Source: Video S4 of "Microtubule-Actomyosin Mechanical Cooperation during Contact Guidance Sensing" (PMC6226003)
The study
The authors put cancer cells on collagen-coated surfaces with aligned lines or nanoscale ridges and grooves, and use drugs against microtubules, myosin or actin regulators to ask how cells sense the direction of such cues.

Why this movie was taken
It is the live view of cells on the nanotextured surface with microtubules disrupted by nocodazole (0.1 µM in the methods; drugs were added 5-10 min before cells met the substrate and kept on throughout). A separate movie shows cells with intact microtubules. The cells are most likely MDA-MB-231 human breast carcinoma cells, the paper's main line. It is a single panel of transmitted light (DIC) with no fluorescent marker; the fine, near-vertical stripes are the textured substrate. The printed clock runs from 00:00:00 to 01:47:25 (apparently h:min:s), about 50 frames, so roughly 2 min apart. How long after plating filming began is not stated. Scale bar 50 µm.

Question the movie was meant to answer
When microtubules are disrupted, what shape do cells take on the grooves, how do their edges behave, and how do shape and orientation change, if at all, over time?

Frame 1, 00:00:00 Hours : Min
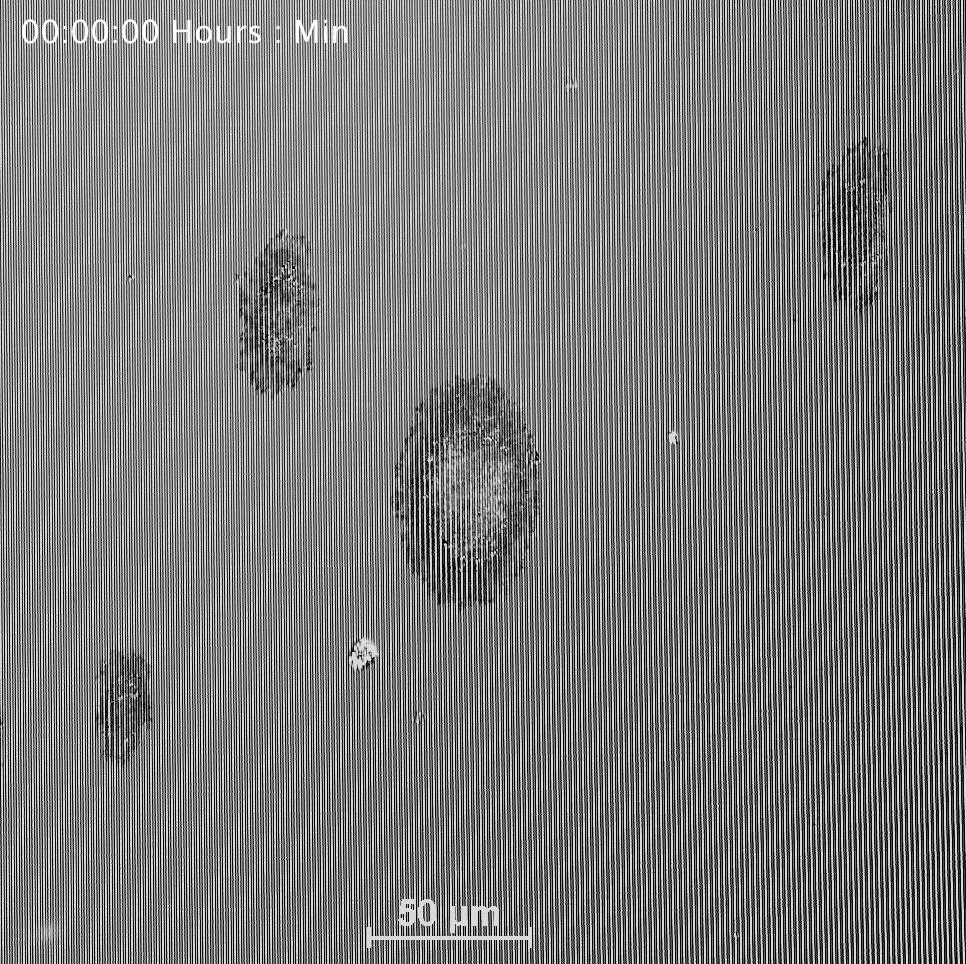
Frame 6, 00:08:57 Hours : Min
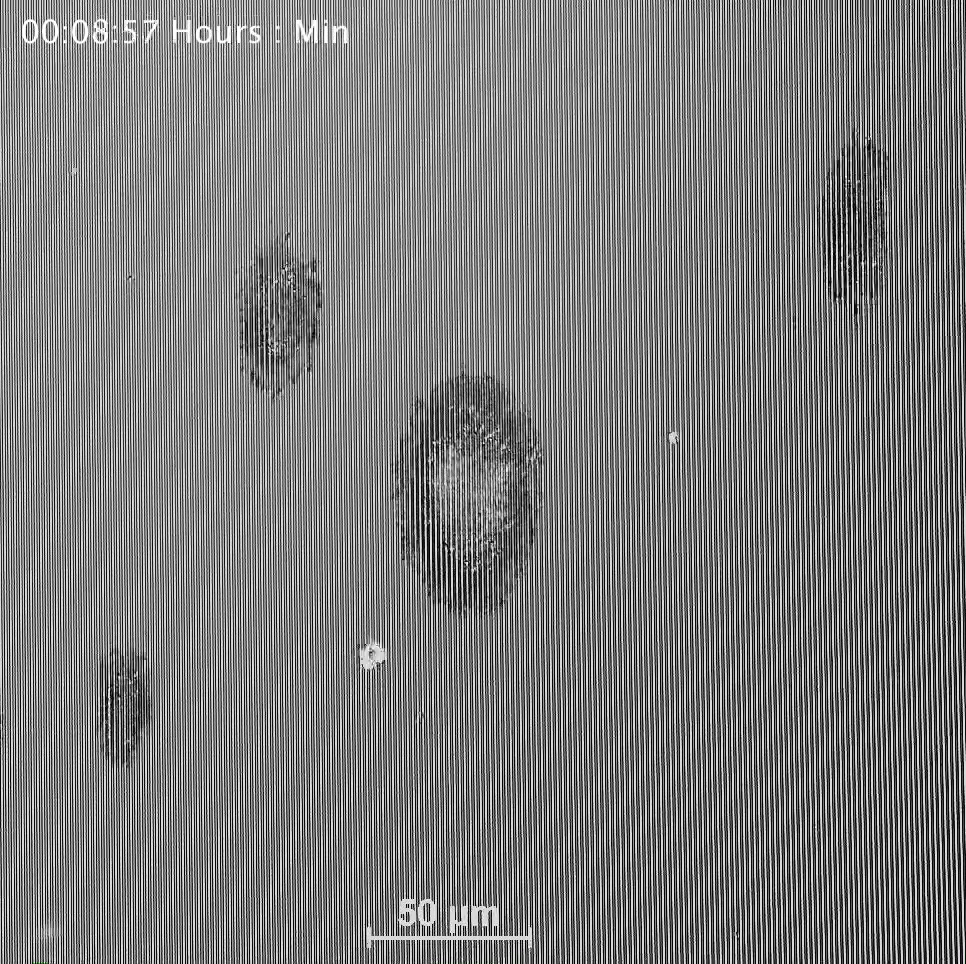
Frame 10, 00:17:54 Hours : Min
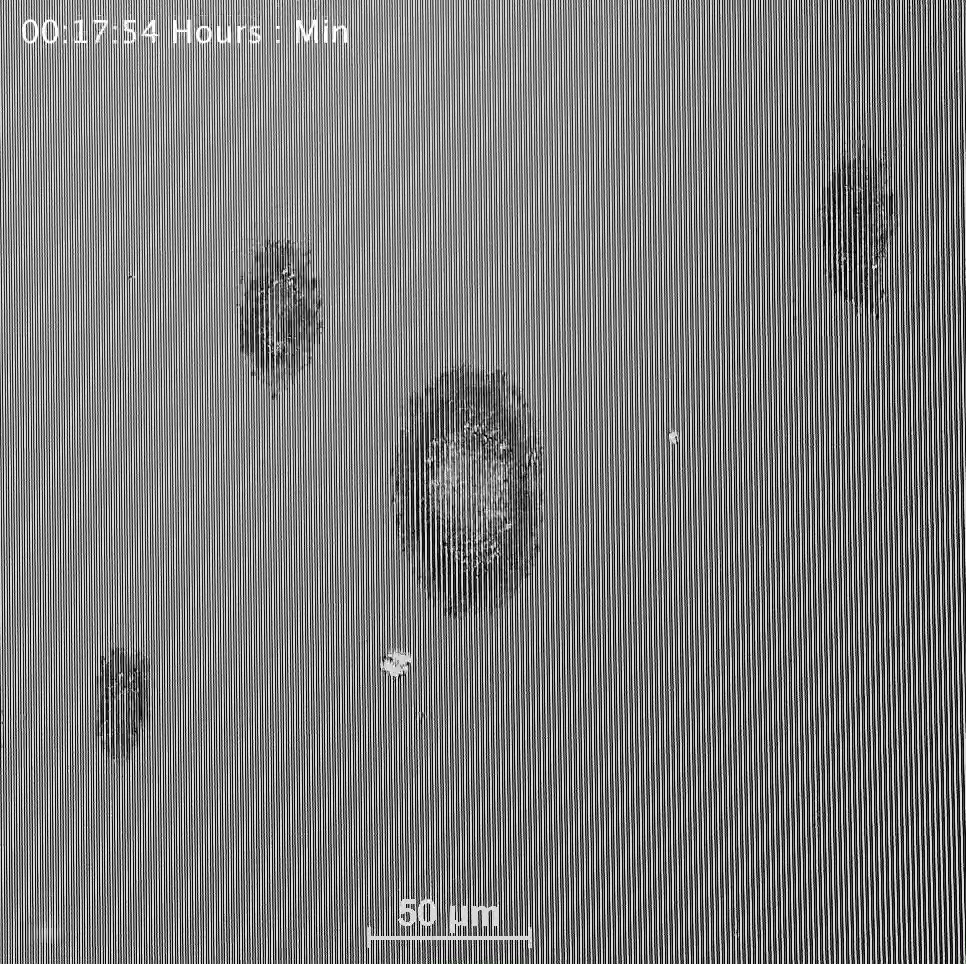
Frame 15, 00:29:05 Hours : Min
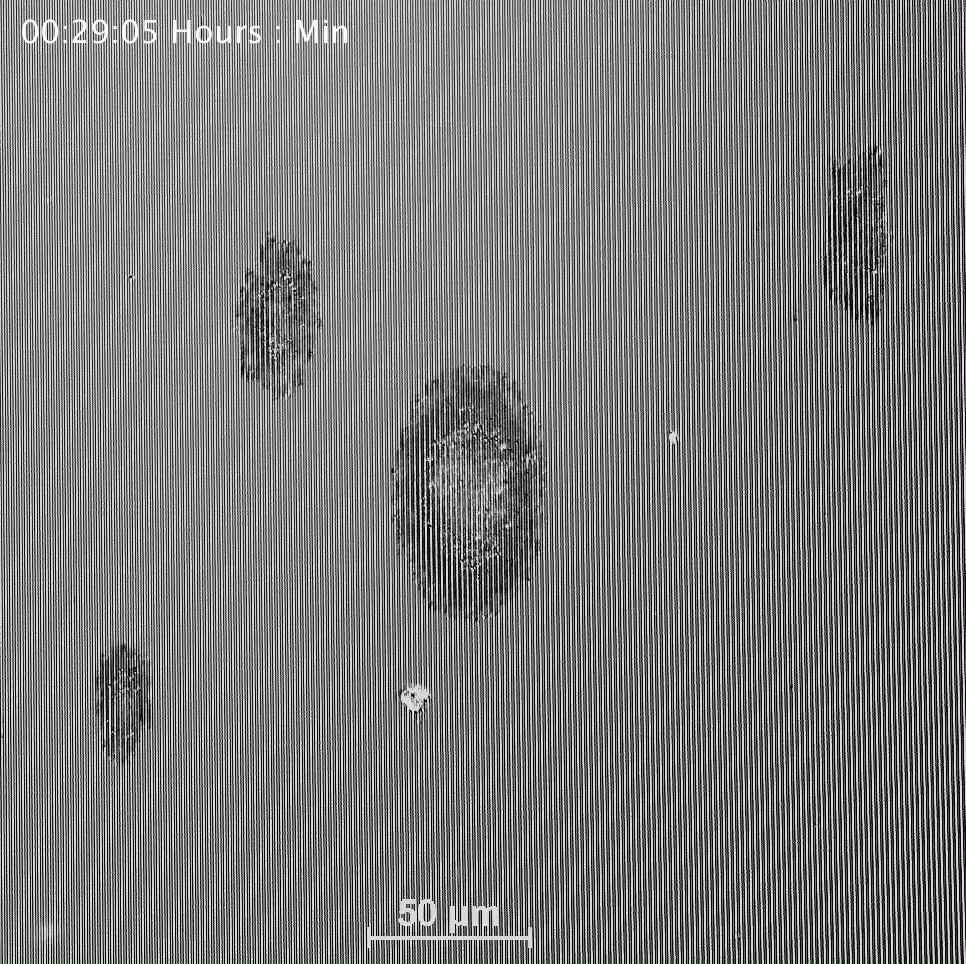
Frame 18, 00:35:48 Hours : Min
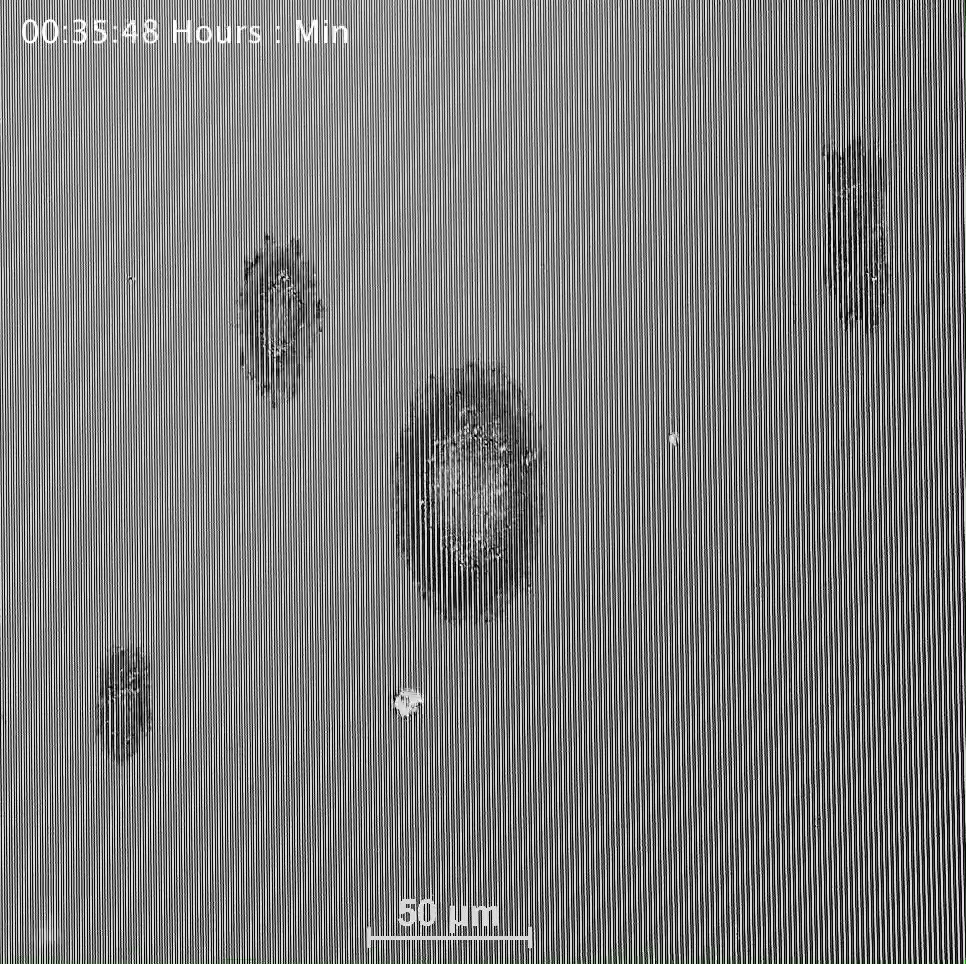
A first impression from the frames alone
The interior reshapes along the grooves more strongly than the cell outline. Frames: the cell lengthens from about 72 to 89 µm at nearly constant width (about 45 µm). Its paler centre goes from roughly 30 x 23 to 41 x 17 µm, so the centre's length/width rises from about 1.3 to 2.4 while the cell's rises from about 1.6 to 2.0. Length times width of the centre is nearly unchanged, so it looks reshaped rather than shrunken. Uniform stretching of the cell would not narrow the centre while the flanks stay put. Established: microtubule loss lets organelles collapse inward and can raise actomyosin tension. Inference: the centre is too long to be an ordinary nucleus alone and is probably organelle-rich cytoplasm. Ridge-parallel contractile bundles or inward flow from the flanks may squeeze it. This adds to the notes, which called it the nuclear region: guidance may act on the interior separately from the edge.

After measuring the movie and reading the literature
Cell's pale centre narrows while outline holds
In one nocodazole-treated cancer cell on nano-grooves, the pale centre turned parallel to the grooves and became longer and narrower than the outline would predict, but its granules moved much less, and the cause and generality are untested.

The cause cannot be tested here: the movie has no actin, myosin or nuclear label, no contractility arm, and only 1 of its 4 whole cells has a measurable pale centre. Everything below concerns that one cell.

Over 107 min the outline lengthens from 73 to 87 µm at almost constant width, raising length/width from 1.65 to 1.89. The pale centre goes from 31 x 24 to 43 x 19 µm, from 1.30 to 2.29. Nine segmentation settings agree and groove contrast outside the cell is flat, so focus or thresholding is a poor explanation. Until about frame 25 the centre lengthens and turns parallel to the grooves; afterwards it narrows by 5 µm while the outline hardly changes. The narrowing is mainly on the right flank, not a symmetric squeeze.

Several results limit the reading. If the rim simply stayed the same width, the lengthening outline would by itself take the centre's ratio to about 1.76, roughly half of the rise (inference). The granules do not travel with the pale border: pole gap +9%, weighted length unchanged, flank span nearly unchanged, weighted width -15%, while a digital squeeze of the same image was readily detected. The interior thus deforms less than the pale patch suggests, and part of the change is probably a sharper step between thick body and thin lamella. In the paper's own fixed nocodazole cells on nanotexture (Fig S4C), the two whole cells have a round nucleus and one elongated across the grooves (by eye), so a groove-elongated interior is not a general rule.

The best account is a cell body that aligns and becomes more spindle-shaped inside a lamella that does not follow. Aligned actomyosin is plausible, since F-actin stays parallel to nanolines after nocodazole while outlines are round (Fig 2), but it is untested. One cell in Video S3, shown in the text with control cells, elongates similarly, from 1.07 to 1.70. It was picked by eye and touches a neighbour; a census of 7 of 19 objects, which missed that cell, found 0 such events. It shows only that the event is not evidently confined to nocodazole.

The paper calls these cells 'dynamically steady'. Fig 4D time-averages a cell closely resembling this one, and Fig 4C shows an elongated inner zone in a fixed cell. The end state is in print; the time course was not found. The nearest outside paper opened, PMC5507932, already links fibre alignment to nuclear shape and orientation. What remains is a modest single-cell time course.

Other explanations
(1) Rim geometry: a constant rim under the measured outline change gives a centre of 44.9 x 25.5, L/W about 1.76, so about half the rise (0.46 of 0.99) needs no internal force (inference). Not the whole story: centre width falls 5.2 µm at constant outline width. Contributor near certain; whole story 10%. (2) Thickness or contrast redistribution with little material flow: for, the small granule change against a working digital squeeze; against, granule weighted width falls 15%. About 30% as the main account of the extra narrowing. (3) Focus, exposure or thresholding: against, stable groove contrast and nine settings; under 5%. (4) Organelle collapse from microtubule loss: against, pale length and area grow and the pole gap does not shrink; 5%. (5) Symmetric squeeze by flank bundles: against, rim widens mostly on the right; 10%. Rivals overlap.

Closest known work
PMC6226003 (source, opened): nearest; same cell type and drug, end-state picture (Fig 4C/4D) and mismatch of fibres and outline; differs in calling the shape steady and not following the interior. PMC5507932 (opened in passages): nearest outside paper opened; fibre alignment affects nuclear shape and orientation, nocodazole among its drugs; fixed cells, not grooves. PMC7642591 (review, opened in passages): contact guidance incl. this paper and nocodazole on deep gratings; the passages read concern outlines. PMC4850729 and PMC4177564: search listings only, not opened. Versaevel 2012: citation only. Left as new: a time course of centre versus outline in one live nocodazole cell.

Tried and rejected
First outline mask clipped at the cell top, redone. Fixed grey thresholds unstable early. Granule hull and mid-band measures failed their positive control, replaced in a check. Percentile granule extents had no positive control. Small cells and S5 not measurable. S3 chosen-cell masks used only for frames 28-49; others include a neighbour or touch the box. S3 census is weak: it missed the chosen cell, several objects touch the frame bottom or are whole cells rather than bodies, and no track passes frame 43; it gives no valid frequency.

